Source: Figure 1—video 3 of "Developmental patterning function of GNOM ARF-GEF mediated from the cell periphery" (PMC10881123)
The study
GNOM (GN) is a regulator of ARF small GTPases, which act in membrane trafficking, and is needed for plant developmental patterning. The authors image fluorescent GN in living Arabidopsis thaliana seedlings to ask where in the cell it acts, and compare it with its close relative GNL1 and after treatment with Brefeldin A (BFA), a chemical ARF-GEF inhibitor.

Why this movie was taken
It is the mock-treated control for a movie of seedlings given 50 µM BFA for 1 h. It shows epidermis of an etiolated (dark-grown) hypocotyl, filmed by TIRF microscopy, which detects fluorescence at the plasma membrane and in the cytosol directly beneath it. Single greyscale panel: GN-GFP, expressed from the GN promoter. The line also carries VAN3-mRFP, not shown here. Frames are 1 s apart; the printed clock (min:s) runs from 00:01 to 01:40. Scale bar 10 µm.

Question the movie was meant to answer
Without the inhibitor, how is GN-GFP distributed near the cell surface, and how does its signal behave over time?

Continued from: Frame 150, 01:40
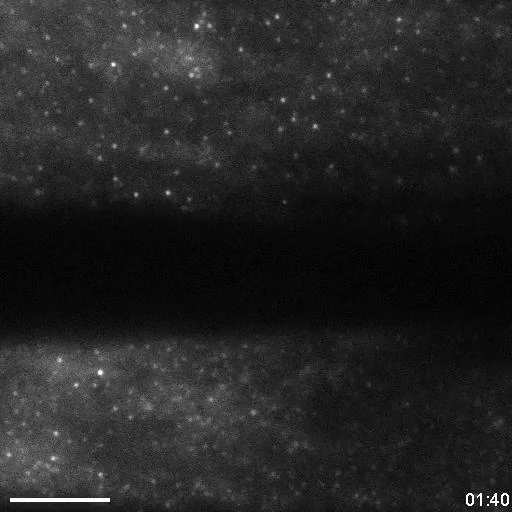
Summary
GNOM (GN) activates ARF GTPases, which recruit trafficking machinery to membranes. In these mock-treated epidermal cells, GN occupies many discrete sites at or near the plasma membrane, above a diffuse, mobile pool. The puncta are present from 00:01, and individual sites gain and lose signal in place from the first seconds (one lower-cell site peaks at 00:05–00:08 and again at 00:20–00:22). One upper-cell site dims, recovers by 00:32 and drops by a third at 00:35. A lower-cell pair about 2 µm apart changes out of step between 00:48 and 01:05, and some sites flare for only 1–3 s. Others last far longer: about a dozen can be followed for all 100 s, brightening and dimming while drifting by less than 1 µm. Meanwhile hazy or granular patches gather and disperse within seconds, for instance at 01:03–01:09 and 01:26–01:31, probably streaming cytoplasm and endomembranes. At 01:40 both populations remain, so GN is probably recruited and released continuously at lasting structures.

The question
The movie answers this partly. It clearly shows the distribution: without the inhibitor, GN-GFP lies in scattered puncta of unequal brightness plus diffuse and patchy signal, at 00:01, 00:41, 01:02, 01:19 and 01:40. It also shows the behaviour: many puncta stay put while their signals rise and fall, best seen at 00:25–00:35 and 00:48–01:05, and the population persists to the end. Signals of different long-lived sites fluctuate without correlation, even among neighbours, so a shared focus or illumination change is not the cause. It does not show whether these changes are molecular exchange or small local depth movements, because TIRF brightness depends on both. Nor does it identify the structures. The effect of BFA can only be judged against the paired movie; there, the GN pattern is largely replaced within 20 s, whereas here about a third of the one-second similarity remains. That compares one field with another of different brightness and geometry, and two cells here are too few to establish typical lifetimes.

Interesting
1. GN reuses positions. Of strongly labelled sites that lost their signal for at least 3 s, about two-thirds lit up again within 0.3 µm, against 15–20% for nearby control positions. One lower-cell place is bright at 00:05–00:08, 00:20–00:22 and 01:35. This could mark lasting trafficking domains. Confidence is moderate to high that places are reused, and moderate that a structure persists between visits, because a site could drop below detection without emptying. Imaging VAN3-mRFP or clathrin alongside would test it.

2. GN sites last for very different times. Of 58 bright sites at 00:01, about 45% could still be followed 20 s later and about one in five 79 s later, while most tracked puncta last only a few seconds. There may be distinct site types, or one broad range of binding times. Confidence is high for the spread and low for separate classes. Single-site FRAP would help to separate a lasting site from lasting molecules.

3. GN-bearing round bodies about 1.5–2 µm across appear beneath the surface: a ring in the upper cell at 00:09–00:13 and several in the lower cell around 01:34. They may be Golgi; Arabidopsis Golgi bodies have been seen to pause near the cortex in work summarised in PMC10656550. Confidence is low to moderate; a Golgi marker and actin disruption would test it.

